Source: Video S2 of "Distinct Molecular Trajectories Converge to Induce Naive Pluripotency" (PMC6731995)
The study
The authors take mouse epiblast stem cells (EpiSCs, a post-implantation-like, primed state), switch on a single inducible driver and change the culture signals to reprogram them to naive pluripotent stem cells. They compare what cells do under different drivers.

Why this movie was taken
It follows living cells driven by Klf2. The EpiSCs carry a doxycycline-inducible Klf2 transgene and two reporters: T::GFP (green; T/Brachyury, a gene of nascent mesoderm) and Rex1::mKO2 (an orange fluorescent protein, shown red; Rex1 is a naive pluripotency marker, silent in EpiSCs). Both are merged on phase contrast in a single field. Medium is 2i+LIF with doxycycline; on day 4 doxycycline is withdrawn and blasticidin added, which selects for cells with active Rex1. IncuCyte imaging, one frame every 45 min; printed clock (read as h:min:s) runs from 41:30 to 184:45, its zero presumably being driver induction. No scale bar.

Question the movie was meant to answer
Which cells, if any, switch on each reporter during Klf2-driven reprogramming, when, and what becomes of them?

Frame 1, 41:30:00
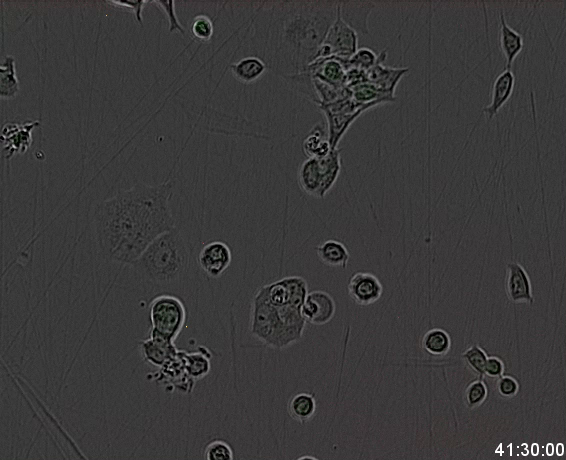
These mouse EpiSCs are primed cells poised to form germ layers, normally sustained by FGF/ERK and activin signalling. The culture now opposes that state: 2i inhibits MEK and GSK3, LIF activates STAT3, and doxycycline keeps the Klf2 transgene on. Klf2 is known from other work to support the naive network, so Rex1::mKO2 should report cells that re-enter it. T::GFP reports a nascent-mesoderm programme, which GSK3 inhibition can also favour by stabilising β-catenin. The movie therefore asks whether cells reach Rex1 directly, pass through a T-positive state, or are diverted into mesoderm.

At about 41 h, the population is sparse and has not settled on one fate. Some cells form a compact, adherent cluster with pointed protrusions, others have flattened into very thin sheets that suggest differentiation, and many sit alone, rounded or spindle-shaped. Fragmented, blebbed remains show that some cells have died, probably because primed cells tolerate loss of ERK signalling and low density poorly. T::GFP is faintly on in a minority, most clearly two clustered cells and an isolated round one; weak signal in other compact cells could be autofluorescence. No cell convincingly expresses Rex1::mKO2, so naive identity is not yet detectable.

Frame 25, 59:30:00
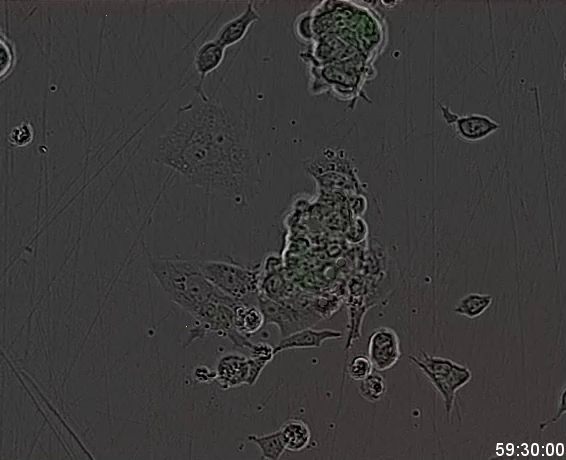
The surviving cells are gathering into cohesive colonies, and T::GFP is now expressed mainly inside them, while Rex1::mKO2 is still not convincingly on. The upper colony pulls in its protrusions and rounds into a dome by about 52 h, reaching its strongest T::GFP near 56 h. It then loosens into lobes, with signal patchy and strongest at one side. The central colony grows from a compact, T-positive clump at 47–50 h, then flattens into an epithelial-like sheet with visible nuclei and much weaker T::GFP, before its edges retract and bleb again. Spreading thins the signal, so dimming need not mean T is switched off.

Rounding probably reflects stronger E-cadherin adhesion and cortical tension. GSK3 inhibition may sustain T: in other EpiSCs, a GSK3 inhibitor induces T rapidly, and only when β-catenin is present (PMC3653965). Thick colonies also add autofluorescence, but the differences between colonies favour real, uneven T expression. Most solitary cells remain spindle-shaped and T-negative, and debris continues to accumulate. A faint mKO2-channel patch beside debris at the central colony's edge could be a dying cell's autofluorescence.

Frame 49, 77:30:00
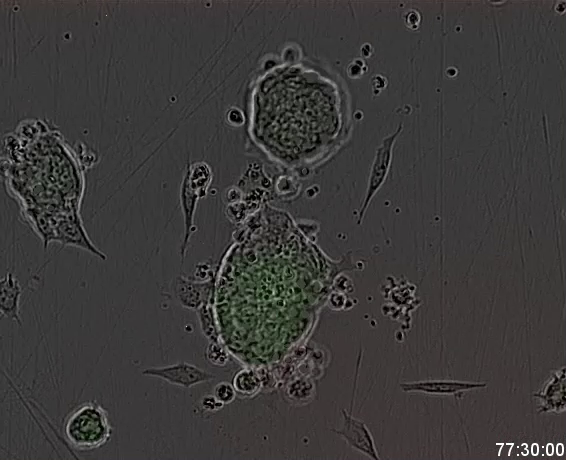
The colonies are now diverging in T expression while sharing the same compact architecture. The central colony pulls in its lobes, becomes a smooth, tightly packed dome by about 71 h and enlarges, while its T::GFP rises to the strongest level so far, most steeply after 73 h. The upper colony also seals into a dome, but its T::GFP is already falling from its 56 h peak: it is about half by 64 h, recovers slightly near 70 h and is about a third by 77 h. It stays thick from about 63 h, so spreading cannot explain the continued loss, and autofluorescence from thickness looks minor. Lower T transcription, with existing GFP diluted by growth and turnover, is more likely. Compaction therefore does not fix T state, even under the same 2i+LIF and Klf2 induction; colonies probably differ in β-catenin signalling or in how far their networks have shifted.

A colony that migrates in at the left also dims as it elongates. Around the central colony, flattened cells withdraw and fragments accumulate, so survival favours cohesive groups. Rex1::mKO2 remains unconvincing: its faint signal lies in peripheral debris, probably autofluorescence.

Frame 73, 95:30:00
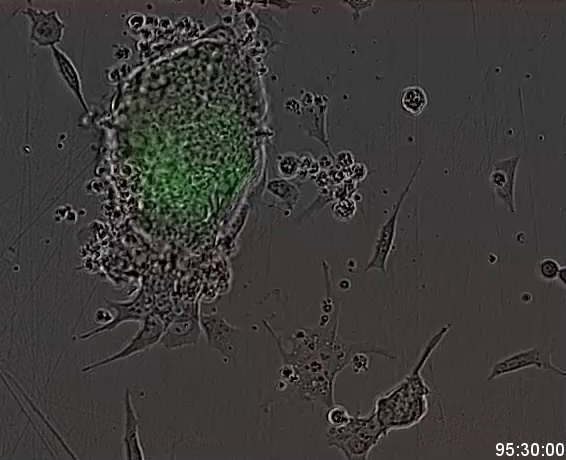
At least four colonies have merged into one chimeric aggregate, with T differences carried in by the parent colonies. A small, partly T-positive colony crawls in from below and reaches the central, T-bright one at 80:30. The elongated, T-dim colony makes contact by about 81 h and is pressed into the same flank by 82 h; the dim upper dome touches at about 83:30 and has fused by 86 h. A single smooth outline then encloses the bright and dim domes, consistent with cadherin adhesion and cortical tension minimising free surface. T::GFP stays in a distinct domain beside dim cells through about 92 h, so sharing a medium and an aggregate does not quickly equalise T state. By 95 h the border is more graded, probably through cell mixing or overlap in depth.

The end where the elongated and small colonies joined becomes granular and sheds rounded fragments, suggesting cell death there, while T-negative cells with long protrusions spread from its base, probably differentiating. Rex1::mKO2 remains unconvincing, with only faint signal over debris. If the clock starts at induction, blasticidin selection is about to begin with no clearly Rex1-positive cells here.

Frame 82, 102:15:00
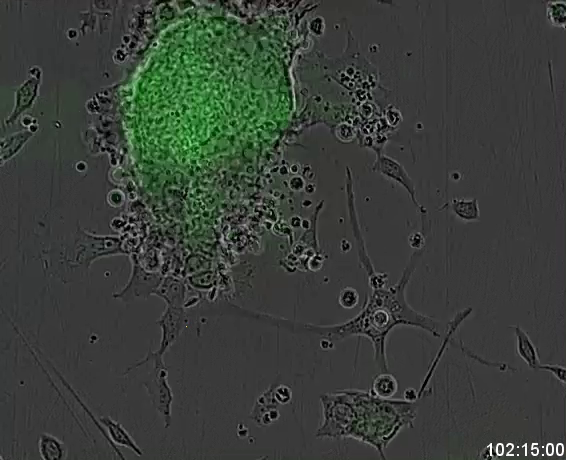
The merged aggregate is rounding into a tight dome, but its sudden gain in T::GFP is not good evidence of T induction. Through 100 h, the T-bright domain keeps roughly its earlier level beside dim cells. At 100:45 the cells are briefly out of focus and the faint mKO2-channel haze has gone, yet the dome is still no brighter; one frame later, at 101:30, its signal has more than doubled, and debris, rounded cells and patches of background brighten too. GFP synthesis and maturation could hardly do this everywhere within 45 minutes. Handling of the plate around day 4, probably the medium change, with altered acquisition or display scaling is likelier. The dome still exceeds its surroundings, so T expression persists, but the once-dim domain cannot be judged T-positive from this step.

The aggregate's granular end stays ragged and keeps shedding fragments, so death probably continues there. Nearby, a T-negative cell extends long, thin processes and the small lower colony flattens into a sheet, both suggesting differentiation. Rex1::mKO2 remains unconvincing, and no blasticidin-specific killing is distinguishable from this earlier death.

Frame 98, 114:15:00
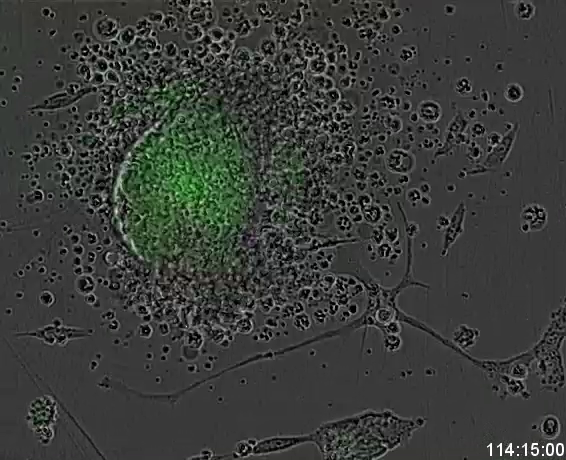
The merged aggregate is losing its periphery while a compact, T-positive core stays intact, and the timing fits blasticidin selection. Shedding stays mostly at the granular end until about 106 h, then spreads; by 114 h rounded, blebbed cells and fragments surround a smaller, smooth-edged dome whose T-positive area has shrunk by more than a third since 102 h. Blasticidin blocks translation in mammalian cells (PMC8287960), so cells without active Rex1, and hence without resistance, should die over hours to days. Loss from the rim fits drug exposure and weakening cell adhesion there better than starvation or hypoxia, which would be expected to hit the core first. Doxycycline withdrawal may contribute.

T::GFP dips by about a fifth until 107 h, then holds nearly steady at its peak through 113 h, so the core is not simply running down, even though new GFP would need translation. Dimmer T-positive patches lie amid the dying cells, so T expression does not guarantee survival. Either the core is less exposed to the drug, or its cells already have some resistance.

The T-negative cell with long processes survives and contacts neighbouring cells; the lower colony also persists, so killing is uneven, perhaps because sensitivity differs. By 114 h mKO2 in the dome's outer half is just above its surroundings, still too weak to call Rex1 activation.

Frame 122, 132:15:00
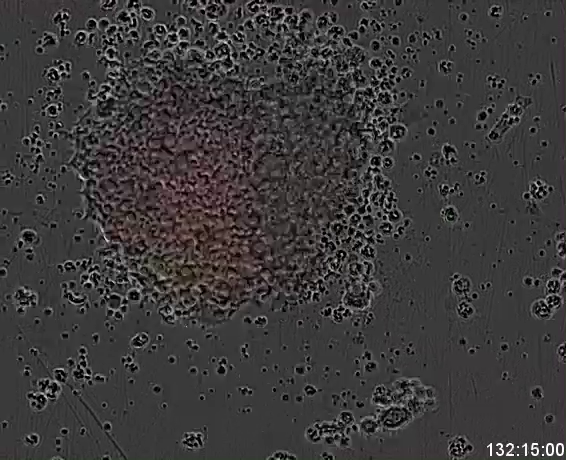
The surviving core is switching reporters under blasticidin: Rex1::mKO2 comes on inside the intact dome as T::GFP goes off. The mKO2 signal climbs steadily from about 116 h, first on the dome's outer side, while it is still smooth, cohesive and strongly T-positive. From about 119 h, T::GFP falls there, so both reporters overlap across much of the dome until about 127 h. A strip on the inner flank keeps T longest and stays Rex1-poor; it is almost gone by 129 h. Resistance driven from Rex1 would explain why these cells live while those around them died. The spatial order favours T-positive cells moving into the Rex1 state, although in a thick dome the signals could come from different, overlapping cells.

The dome relaxes between 123 and 129 h, its smooth edge giving way to a broader, cobbled colony that spreads over its substrate; its footprint grows by more than half. Thinning can therefore explain only part of the T loss, which is more than tenfold in about 11 h and also faster than dilution by division would allow, unless display scaling hides weak signal. The new colony's outer flank, beyond the last T-positive strip, remains dim for both reporters.

The long-process cell is lost between 127:00 and 127:45, and the lower colony shrivels into a blebbed clump, so Rex1-negative neighbours survived only for a time.

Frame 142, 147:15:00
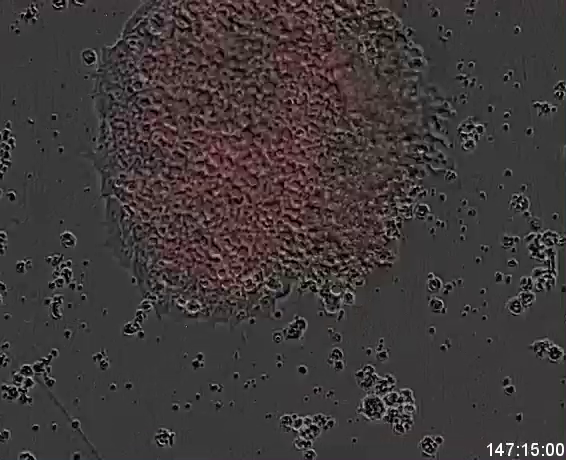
The Rex1-positive colony is growing under blasticidin, and Rex1::mKO2 is now on across most of it. The mKO2 domain occupies the inner part at 132 h, reaches into the dim outer flank by about 145 h, and its area more than doubles over this interval while its signal strengthens steadily. Rex1-linked blasticidin resistance explains survival, and persistence after doxycycline withdrawal suggests a naive network no longer needing the Klf2 transgene, though one reporter cannot prove that.

T::GFP is essentially undetectable after about 133 h, apart from faint tints near the lower margin that do not persist. Rex1 is therefore maintained without continuing T expression. Its domain descends from the dome that was T-positive before, so cells probably passed through a T-positive state, but without single-cell tracking, outgrowth of a T-negative minority remains possible.

The colony's left margin pulls into a taut arc anchored at a protrusion, probably by actomyosin tension, then relaxes into a ruffled, spreading fringe. Cell division and flattening may both enlarge it. The Rex1-negative clumps outside remain dead debris.

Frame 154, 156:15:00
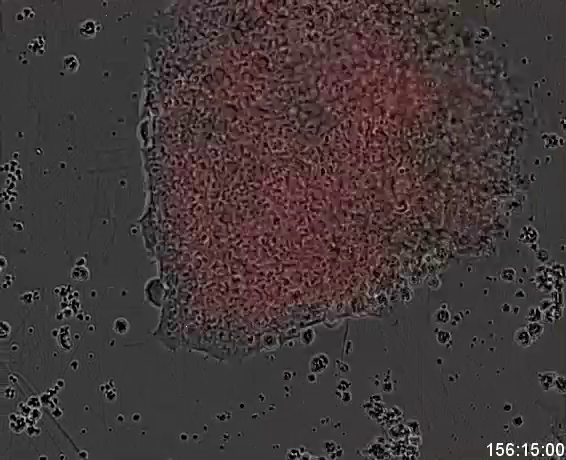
The Rex1-positive colony keeps surviving under blasticidin and extends its reporter domain, which supports established naive identity. Rex1::mKO2 moves further into the dim outer flank and becomes more continuous, though a patch in the interior and the thin rim stay weak. New Rex1 activation, division of positive cells and their movement outward could all contribute. The weak rim may hold less reprogrammed cells or simply be thinner.

The colony gains little width overall because its two sides act oppositely. Relative to the fixed debris, the left margin retracts into a nearly straight, taut edge by about 153 h, leaving faint fibres on the substrate that look like retraction fibres, while the opposite flank advances. Actomyosin tension between anchored corners would explain this, so cell movement reshapes the colony as well as growth. Faint T::GFP tint fluctuates between frames, giving no sign of renewed T expression. The Rex1-negative debris outside shows no recovery.

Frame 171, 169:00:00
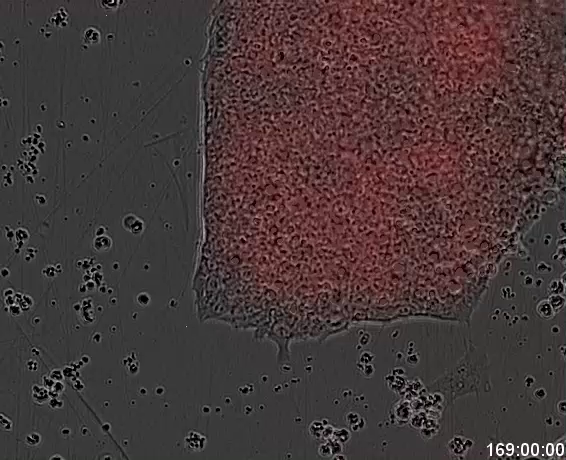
The Rex1-positive colony continues to expand under blasticidin, with its naive programme apparently self-sustaining about three days after doxycycline was due to be withdrawn. Its advancing flank reaches the edge of the field by about 160 h, and Rex1::mKO2 follows into the lower part of that side. The outermost cells remain dim, so spread of positive cells or later Rex1 activation could explain the extension. Signal is still uneven, with a persistent strong patch, but its typical level across the colony rises by about half while the background stays constant. More reporter per cell, a larger positive fraction or a thicker colony could each contribute.

The colony is also reshaping: its lower flank fills a notch after about 161 h, while the left margin alternates between ruffled and taut and retracts relative to debris. Smooth edges strung between anchored corners suggest actomyosin cables pulling against adhesions. T::GFP shows no convincing return.

A very thin, Rex1-negative shape first shows at the tip of the colony's lower corner at about 165 h and lies apart from it by 168–169 h. It is probably a flattened cell leaving the colony, though a lamella left behind is possible. From about 166 h the rim of a second cohesive colony pushes into the field from the lower border, so another group has survived selection nearby; its visible rim is too dim to judge Rex1.

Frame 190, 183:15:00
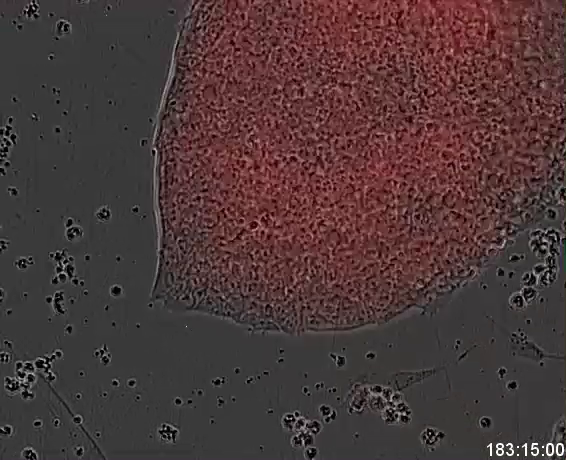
The Rex1-positive colony is still consolidating under blasticidin, with Rex1::mKO2 reaching closer to its margins and growing brighter. Signal fills in toward the left edge and into the previously dim outer flank, so spread of positive cells or later Rex1 activation continues. The typical level rises by a further quarter to a third, a trend that outlasts the frame-to-frame flicker and continues the earlier increase; it suggests Rex1 activity is sustained or strengthening, although thickening could add to it. Measured against the debris, the left margin now advances modestly, and the lower flank loses its pointed protrusions to form a smooth arc, consistent with growth balanced by edge tension. T::GFP does not convincingly return.

The thin shape below the colony was a living cell: it contracts from a flat sheet into a spindle beside the debris. The second colony advances farthest at about 172–173 h, then withdraws from view by about 182 h, leaving a process-bearing cell that first extends from its edge at 173–174 h. Neither that cell nor the spindle visibly expresses Rex1, so some reporter-dim cells persist under selection, perhaps differentiated cells shed by surviving colonies with low or residual resistance. Overall, the movie supports Klf2-driven cells reaching a stable Rex1-positive state, probably through T-positive cells, although lineage remains unproven.

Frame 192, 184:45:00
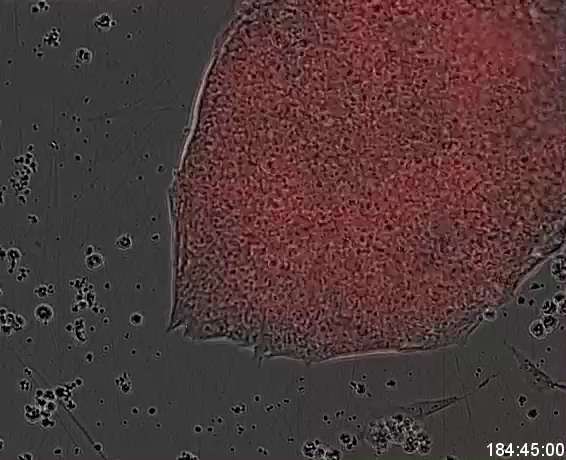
The Rex1-positive colony ends the movie alive and cohesive, with no visible fate change in this last 90 minutes. Rex1::mKO2 still covers most of it, with a persistent dim interior patch and weak rims, while T::GFP does not convincingly return.

What changes is edge mechanics. Measured against the debris, the upper left margin pulls inward, with thin projections lying just outside it at 184:00, probably retraction fibres; the lower left corner barely moves. The ragged right flank draws into a taut arc, again suggesting actomyosin tension between adhesions. This rapid remodelling is too brief to reveal net growth.

Below the colony, the Rex1-negative cell narrows further and shows a long process, so it is still alive. Klf2 therefore yields a surviving Rex1-positive colony where T was previously expressed, while most other cells die. A T-positive intermediate remains the likely route, but population-level overlap cannot prove lineage, and Rex1 alone cannot prove full naive pluripotency.

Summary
Klf2 induction in 2i+LIF pushes primed EpiSCs towards the naive network, and blasticidin then tests which cells have active Rex1. At 41:30, sparse cells are dying, flattening or clustering, with faint T::GFP in a few and no convincing Rex1::mKO2. From about 50 to 77 h, survivors compact into domed colonies. One becomes strongly T-positive while its neighbour, brightest near 56 h, dims in the same medium. At least four colonies fuse by about 86 h, and the T-bright domain remains distinct until about 92 h. A jump in T::GFP at 101:30 follows plate handling or altered imaging and is not biological evidence. After selection was due to begin (96 h, if the clock starts at induction), many cells die around the aggregate, but its T-positive core survives. Rex1::mKO2 rises inside that core from about 116 h, starting on its outer side, and T::GFP fades there afterwards, becoming essentially undetectable by about 133 h. The dome spreads into a colony that reaches the field edge by about 160 h, its Rex1 signal growing and brightening. At 184:45 it is alive, cohesive and largely Rex1-positive, with no convincing return of T.

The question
The movie answers this partly. Timing and outcome are fairly clear: T::GFP appears in a minority at 41:30, strengthens in compact colonies and dominates part of the fused aggregate at 95:30. Rex1::mKO2 emerges from about 116 h in a dome still strongly T-positive, overlaps T::GFP until about 127 h, and covers most of a growing colony at 156:15 and 184:45. The last T-positive strip, on the dome's inner flank, is Rex1-poor. Most T-negative solitary cells and some T-expressing cells die or leave view. This sequence favours Klf2-driven cells passing through a T-positive, mesoderm-like state before reaching Rex1. It does not prove that route: cells are not individually tracked, signals overlap in a thick dome, T-dim cells joined the aggregate, and this is one field of one driver.

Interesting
1. Rex1 becomes visible nearly a day after doxycycline was due to be withdrawn, although the core survives blasticidin in the meantime. Sustained Klf2 might delay the final step, or weak Rex1 activity might give resistance before mKO2 is detectable. The lag is clear, but its cause is uncertain. Varying the withdrawal time, without blasticidin, and measuring Rex1 transcripts would separate these.

2. T-bright and T-dim colonies fuse before Rex1 appears, so the final colony may have several founders. Fusion is certain; the Rex1 founders are unknown. Mixing colour-barcoded lines and tracing T-expressing cells with inducible T-Cre would show which parents contribute, and whether dim neighbours are recruited or simply displaced.

3. Rex1-negative cells with processes remain alive near the colony after 168 h, despite blasticidin. One first shows at the colony's corner and another extends from the edge of a second colony that briefly enters view, so they may be cells that left surviving colonies and lost Rex1, or differentiated cells with residual resistance. Their survival is clear; their identity is a guess. Lineage staining and measuring resistance-gene expression would test this.

